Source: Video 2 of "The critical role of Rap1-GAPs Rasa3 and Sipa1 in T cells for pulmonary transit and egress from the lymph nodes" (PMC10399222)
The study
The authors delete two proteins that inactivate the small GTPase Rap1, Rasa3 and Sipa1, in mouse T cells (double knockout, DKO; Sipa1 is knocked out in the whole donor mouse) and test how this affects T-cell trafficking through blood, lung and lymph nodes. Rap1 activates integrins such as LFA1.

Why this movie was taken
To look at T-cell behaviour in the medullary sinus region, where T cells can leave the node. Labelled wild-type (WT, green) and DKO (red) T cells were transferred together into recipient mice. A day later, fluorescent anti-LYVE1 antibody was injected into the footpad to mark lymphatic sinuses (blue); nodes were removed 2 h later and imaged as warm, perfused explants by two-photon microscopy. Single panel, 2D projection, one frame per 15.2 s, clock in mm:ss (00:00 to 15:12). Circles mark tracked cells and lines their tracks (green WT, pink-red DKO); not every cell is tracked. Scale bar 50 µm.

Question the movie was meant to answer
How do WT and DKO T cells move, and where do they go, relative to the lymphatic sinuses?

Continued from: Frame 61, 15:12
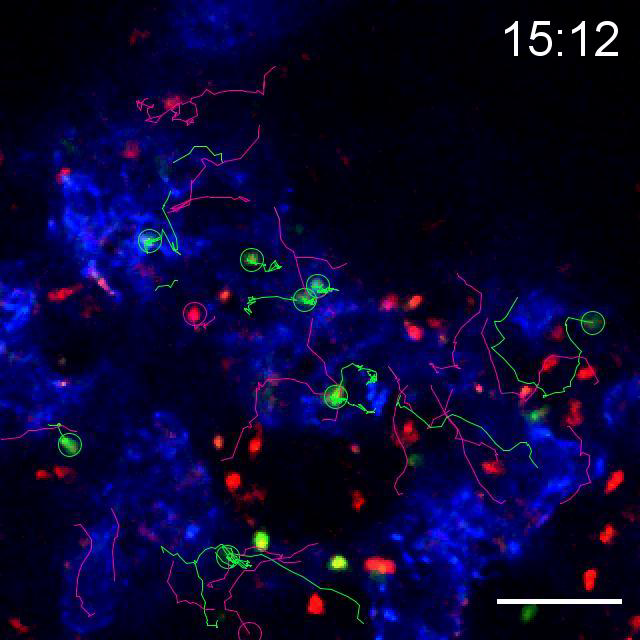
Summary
T cells crawl through the medullary region, turning between cords and LYVE1-lined sinuses. Rap1 and LFA1 are expected to set part of their grip, and Rasa3 and Sipa1 should help release it; but lymph-node T cells also move without integrin anchorage (PMC4865483), and medullary sinus lining carries only weak ICAM1 in naive mice (PMC10452152). From 00:00, WT and DKO cells occupied both territories. By 03:02 one DKO cell had run about 47 µm in two minutes and another 33 µm, while other cells of both genotypes paused. Between 04:48 and 09:07, cells of both genotypes moved along or near sinuses, reversed and resumed crawling. In one cord, visible DKO cells rose from about one to three to five around 07:20–10:30, then fell again, much of this as cells brightened from depth. A WT cell followed a LYVE1-positive border, then left it by 10:53. At about 11:54, a WT then a DKO cell faded at nearly the same place beside a curved LYVE1-rich band. Several WT cells stayed almost parked for ten minutes or more, although one broke away before 15:12. Deleting both Rap1 inactivators therefore did not prevent crawling or impose general arrest, but integrin activity and adhesion were not measured here.

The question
The movie answers this partly. Both genotypes crawl, pause, turn, approach LYVE1-positive sinuses and leave them (03:02, 04:48, 08:21, 10:53). Circled DKO cells are not slower: their median displacement in one minute is about 10 µm (19 cells), against 3 µm for WT (15 cells), a figure lowered by the parked WT cells and by the choice of which cells to track. Moving cells are not strongly concentrated over LYVE1: 50% of DKO and 58% of non-parked WT positions fall in the LYVE1-richer half of the field. DKO cells show no obvious lasting arrest at the sinus or in the cord. Where cells finally go is not answered: the 2D projection cannot place a cell in the lumen, on the lining or in the tissue. The paired disappearance at 11:54 could be sinus entry or movement in depth. A reduced crossing rate in DKO cells could be missed, because crossing is unresolved, tracking is selective and this is one 15-minute field. Pooled tracks and three-dimensional crossing counts are needed.

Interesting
1. The longest clear parking is by tracked WT cells: two central neighbours shift only about 5 µm or less net from 00:00 to 15:12, about as far as the tissue itself drifts, so relative to the tissue they move some 2 µm. They may be held by a local partner or niche. The parking is clear; its cause and any genotype difference are uncertain. Three untracked bodies in the DKO channel also stay fixed throughout, but they carry several times more WT-channel signal than other DKO cells, so they are probably autofluorescent cells or debris rather than arrested DKO cells. Labelling dendritic cells, macrophages and stroma, and comparing all dwell times blindly, would test this.

2. Cells of both genotypes reuse paths, including the lower sinus margin (06:50–08:21). Stromal fibres or sinus borders may guide them; I am moderately confident, since crowding could produce coincidental overlap. Imaging the fibres and comparing path reuse with randomized tracks would test it.

3. WT and DKO cells fade successively beside the curved LYVE1-rich band (11:54), and WT signal appears there at 15:12. This may be a portal that cells can probe and leave, but confidence is low. Fast volumetric imaging with a lumen tracer, with and without S1PR1 blockade, could distinguish entry, return and movement in depth.

